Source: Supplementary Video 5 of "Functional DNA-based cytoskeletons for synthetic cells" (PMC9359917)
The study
The authors build filaments from self-assembling DNA tiles, enclose them in cell-sized water-in-oil droplets, and test whether they can imitate features of natural cytoskeletons. The system is cell-free; no living cells are filmed.

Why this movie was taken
It belongs to the tests of cargo carriage along filaments. The filaments (250 nM) carry RNA overhangs; the cargo is small unilamellar lipid vesicles (SUVs, 25 pM, mean diameter about 65 nm) coated with complementary DNA. The droplet also contains RNase H (0.25 units/µL), an enzyme that cuts RNA only where it is paired with DNA. Orange is Cy3, placed on the filaments' cleavable RNA-DNA overhang strands rather than on the tile core; red is Atto633 in the vesicle membrane. After a title card, one droplet is shown as a two-colour confocal time series. A clock in minutes is printed at top left and reads 135 min in the last frame; the frame interval is not stated. Scale bar 20 µm.

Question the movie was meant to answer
With RNase H present, what happens over time to the brightness and distribution of the filament and vesicle signals inside the droplet?

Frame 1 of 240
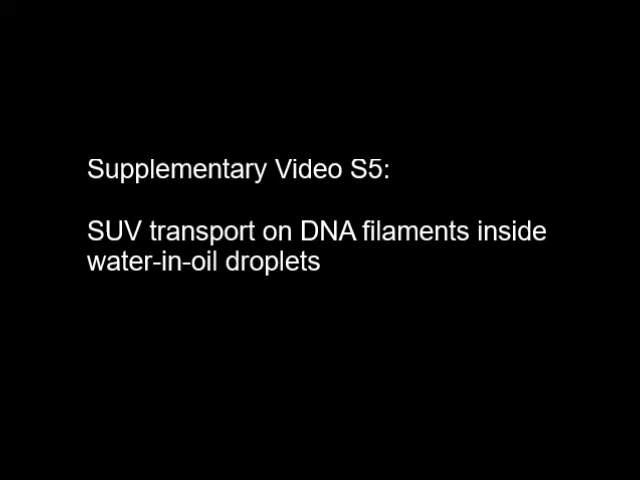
The system is a cell-free cytoskeleton mimic: DNA tiles self-assemble into filaments inside a cell-sized water-in-oil droplet, where they serve as tracks for lipid vesicles about 65 nm across. Each vesicle carries many DNA strands that pair with RNA overhangs on the filaments, so it should be held by several weak links at once. RNase H cuts the RNA only where it is paired with DNA, that is, under a bound vesicle. The freed vesicle strands can then pair with uncut overhangs nearby, so the vesicle should roll away from the track it has already consumed. This is a burnt-bridge mechanism, powered by RNA hydrolysis rather than by an ATP-driven motor such as kinesin, and its direction is biased only by the spent track behind it.

Cy3 sits on the cleavable overhang strands, so its loss from filaments would report cutting, not necessarily filament disassembly; bleaching could also dim it. Atto633 reports where the vesicle membrane is, although bound, rolling and detached vesicles may be hard to tell apart.

This frame is only the title card, so the droplet's starting state is not yet visible. Its word "transport" is the authors' interpretation, still to be tested against the two signals.

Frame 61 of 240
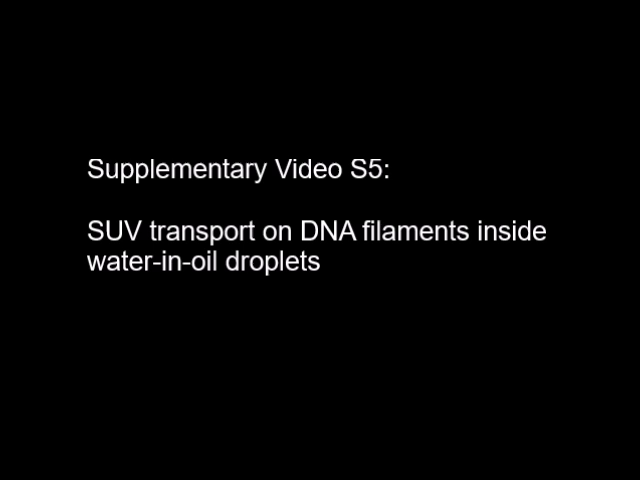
The droplet has not yet been shown: the title card is still up, so neither the filaments (Cy3) nor the vesicles (Atto633) can be judged, and no RNase H cutting or vesicle movement can be inferred. These frames are not reaction time either, and only the printed clock will show how long the enzyme has been acting once the droplet appears.

The concentrations do set an expectation. If 250 nM counts DNA tiles, as is probable, there are about 10,000 tiles for every vesicle at 25 pM. Because RNase H needs an RNA-DNA pair, each vesicle would have to visit many overhangs before the track is spent, so Cy3 loss caused by cutting should probably be gradual rather than sudden.

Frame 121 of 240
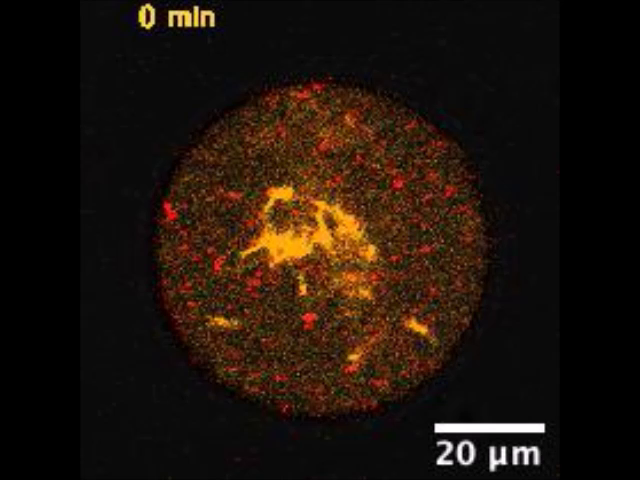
At the start of the imaging clock, most visible track is gathered into one branched Cy3 network about 25 µm across near the middle of the 60 µm droplet, with a few short bundles elsewhere. Its strands are micrometres thick, so they must be bundles or tangles of many filaments. Multivalent vesicles may cross-link them, but salt or crowding could also do so. Fainter Cy3 throughout the lumen probably comes from unbundled filaments, free overhang strands or both.

Most Atto633 spots lie away from the bundles, scattered through the lumen and at the droplet edge, so the vesicles are not clearly concentrated on the thick track. Some may ride on thin filaments, and intense Cy3 could mask others within the network. The largest spots are probably vesicle clusters.

The strong Cy3 shows that many overhangs remain on the track. However, 0 min need not be when RNase H was added, and one time point cannot show cutting or transport.

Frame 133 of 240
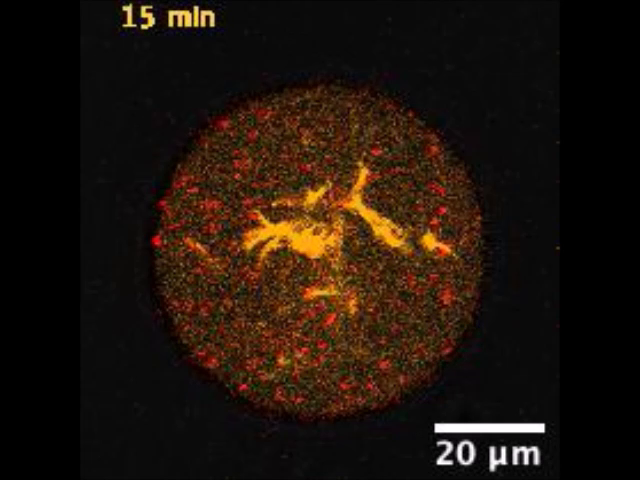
The filament track has moved and changed shape but is not visibly spent. After 15 min, the section shows a splayed bundle and a separate forked one where the single branched network lay, with several shorter pieces around them. RNase H could loosen such a network by cutting vesicle cross-links. However, bundles suspended in fluid also drift, bend and rotate, and a thin confocal section can make a still-connected network look broken, so fragmentation is not established.

Cy3 on the bundles stays about as strong as before, so most overhangs are probably still in place. This fits the expected gradual cutting, though near-saturated signal could hide a modest loss.

Vesicles remain scattered through the lumen and along the droplet edge. A few Atto633 spots now touch bundle tips, which could be binding or chance overlap. Free vesicles, and even micrometre-sized clusters, could diffuse across much of the droplet in 15 min, so their new positions do not demonstrate rolling.

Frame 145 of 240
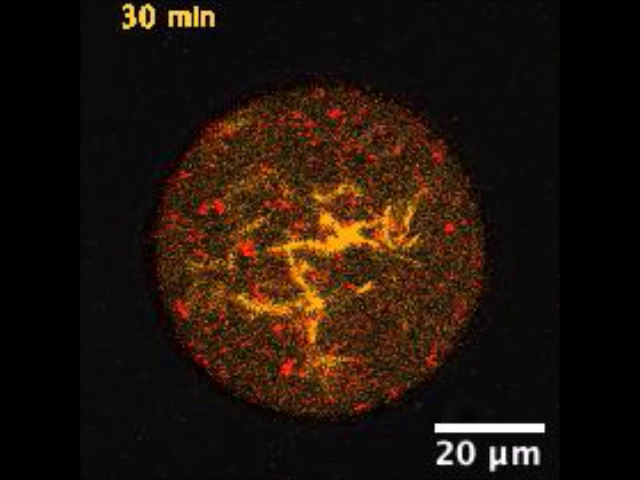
The filament track opens out without losing its overhangs. It again looks like one branched network, now about 40 µm long: a compact node with arms, joined through a thin strand to a second forked bundle. This supports the earlier caution that the separate pieces at 15 min could reflect drift and the thin confocal section rather than lasting breakage.

The strands in this section are mostly thinner, and one arm frays into fine threads, yet the summed bundle Cy3 stays within about 5% of its 0 min value. Label has therefore spread over more, thinner strands rather than left the track. RNase H may be loosening bundles by cutting vesicle cross-links, but a network that has turned could look the same. Cy3 in the lumen is less than a tenth above its 0 min level, too little to distinguish released strands from blurred filaments above or below the section.

A few Atto633 spots are larger and brighter, probably vesicle clusters that grew or drifted into the section. Most still lie off the thick track, so cargo rolling remains unproven.

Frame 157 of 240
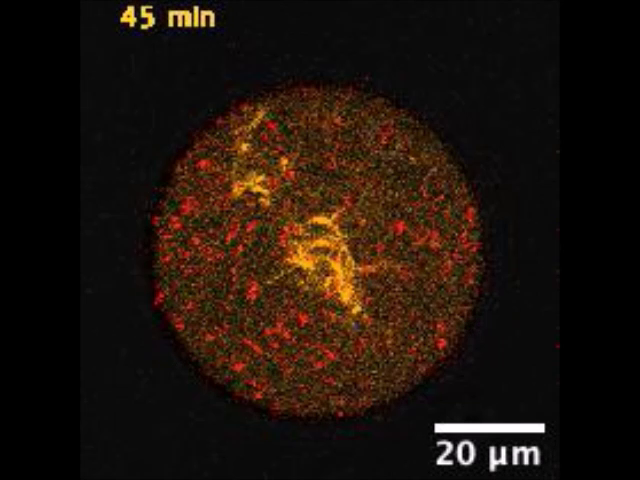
The visible Cy3 track has shrunk, the first change in the direction expected if RNase H is spending the overhangs. Bundle Cy3 in this section falls by almost 40% in 15 min. A looser mesh roughly 20 µm long replaces the wide network, with a smaller, dimmer cluster nearer the droplet edge. The solid bright node is gone, and gaps now separate the strands. Cutting would remove Cy3 and could also release vesicle cross-links, loosening bundles without dissolving the tile core. However, the network has clearly moved again, so bundles leaving the section could explain the same loss. Lumen Cy3 stays level, which argues against uniform bleaching but also gives no sign of released strands.

Atto633 spots are about as numerous as at 30 min and remain mostly off the mesh, so the track loses Cy3 without an obvious burst of freed vesicles. Some spots look like short streaks where no Cy3 track is visible, but similar elongated spots were already present earlier. Neighbouring vesicles, motion during the scan or video compression could make them, so they do not identify hidden filaments or rolling.

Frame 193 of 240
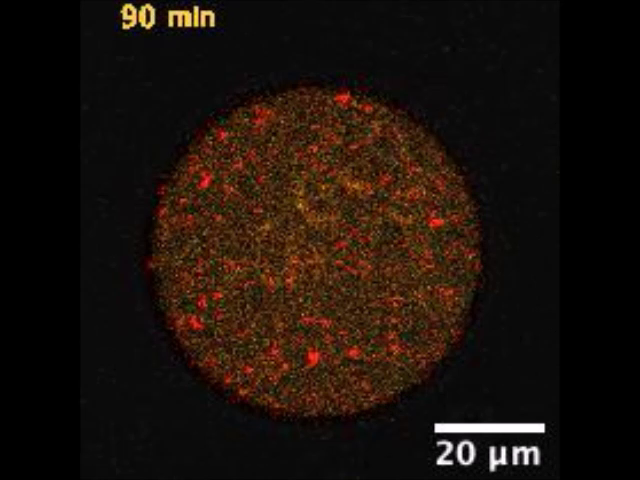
The track has lost nearly all its concentrated Cy3, which fits RNase H spending the overhangs. By 60 min a smaller, dimmer mesh remains, with one curved bundle and a small piece beside it, together holding about 35% of the starting bundle Cy3. By 75 min only hazy patches and a small bundle near the droplet edge remain, about 10%, and by 90 min just faint traces. Similar amounts disappear between 45 and 60 min and between 60 and 75 min, so cutting need not have sped up. Fairly steady loss would fit a limited number of vesicles or enzymes working while overhangs are still plentiful, though one section gives only a rough rate.

Lumen Cy3 persists nearly unchanged, so uniform bleaching alone is a poor explanation. Yet the haze has not gained what the bundles lost. Released strands diluted through the droplet might add too little to notice, or bundles could have left the section; gradual dimming before disappearance makes cutting or dispersal more likely. The unlabelled tile cores may survive.

Vesicles remain as scattered Atto633 spots and clusters, so the membrane cargo outlasts the track signal. At 60 min several border the loosened mesh, with Atto633 beside it about a fifth above that expected for random placement. This could be binding, but colour blur in the movie may contribute, and directed rolling is still not shown.

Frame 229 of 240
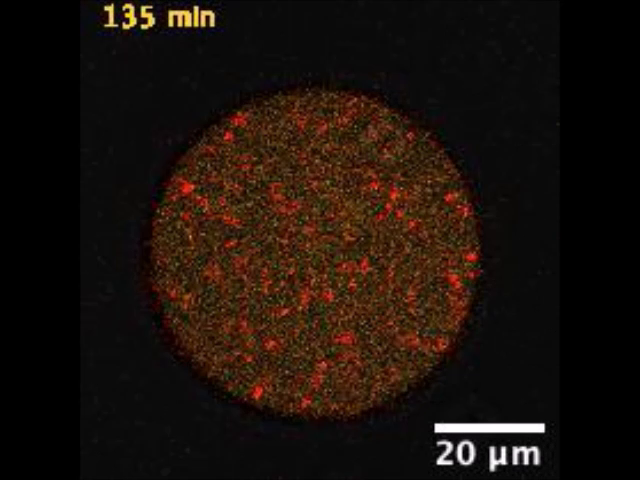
The track signal reaches its end state: overhangs are no longer concentrated on any filament bundle. At 105 min at most one small patch is left, barely above the haze, and by 120 and 135 min Cy3 is almost even through the lumen, with no bundle returning. Repeated absence makes drift out of the section a weaker explanation. RNase H has probably cut most overhangs, letting their labelled ends diffuse away, though dispersed filaments that still carry overhangs could give the same haze. The haze ends no clearly brighter than it began, so the movie does not account for where the lost label went; dilution through the droplet, with some bleaching, could hide it. Bare tile cores would be invisible here.

The vesicles keep their membrane signal, within about a tenth of its starting level, but gather nowhere in particular; spots rearrange between time points without a consistent direction. At 25 pM, roughly 40 vesicles are expected per micrometre of section depth, so smaller spots could be single vesicles and only the largest need be clusters.

With its fuel spent, rolling should stop and vesicles should simply diffuse. The movie supports overhang loss from the track, but only controls lacking RNase H or vesicles could tie it to vesicle-driven cutting.

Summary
This cell-free droplet combines a DNA filament track, vesicle cargo and RNase H. Vesicle DNA should pair with the track's RNA overhangs; RNase H then cuts the paired RNA, freeing vesicle strands to bind fresh overhangs. Such burnt-bridge rolling consumes its track.

At 0 min, thick filament bundles form a branched network, and strong Cy3 shows many overhangs on it. Through 30 min the bundles drift, bend and splay, but their summed Cy3 stays within about 5%. It then falls to about 60% of the start at 45 min, 35% at 60 min and 10% at 75 min. Traces remain at 90 min, and almost nothing from 105 min, while diffuse lumen Cy3 persists. RNase H has probably cut most bundle overhangs; whether bare filaments survive cannot be seen. Atto633-labelled vesicles persist as scattered spots and clusters and are never clearly concentrated on the bundles. The droplet stays about 62 µm wide, so swelling does not explain the loss.

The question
With RNase H present, filament Cy3 changes from bright bundles to a nearly even lumen haze within about 105 min. The haze stays within about 10% of its starting level, so the section loses roughly a fifth of its total Cy3. Vesicle Atto633 outside the bundles stays within about 15% of its starting level; its spots rearrange without lasting accumulation or a common direction. Frames 121 and 145 show the rich track, 157 its thinning, 193 near loss, and 229 the end state.

The movie answers the descriptive question clearly for one section of one droplet. It does not establish the cause, since no control without RNase H is shown, or rolling, since 15 min intervals cannot follow individual vesicles. In the paper's Video 2, differently modified DNA filaments without RNase H stay gathered for 75 min, so clusters need not fade when imaged; it is not a matched control.

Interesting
First, bundles splay by 30 min, before their Cy3 falls. Cutting a few vesicle cross-links might unbundle filaments early. Confidence is low, because the network also turns and magnesium alone can cluster DNA filaments (PMC9134502). Label tile cores separately and image whole volumes, with and without vesicles or RNase H.

Second, about 90% of bundle Cy3 disappears between 30 and 75 min, at a fairly steady rather than accelerating rate. If each tile carries one overhang, that needs about three cuts per second per vesicle, and more if few are engaged. Visible vesicles are not concentrated on the track, so DNA shed from vesicles might direct cutting too. This is speculative, as bright Cy3 can hide small vesicles and a multivalent roller could cut several strands at once. Compare washed vesicles, free complementary DNA and no vesicles.

Third, vesicles border the loosened mesh at 60 min, about a fifth more than random placement predicts. They may be binding newly exposed overhangs as bundles open. Confidence is low, from one droplet and compressed video. Separate uncompressed channels, core labelling and imaging several times per second would test this and reveal any rolling.

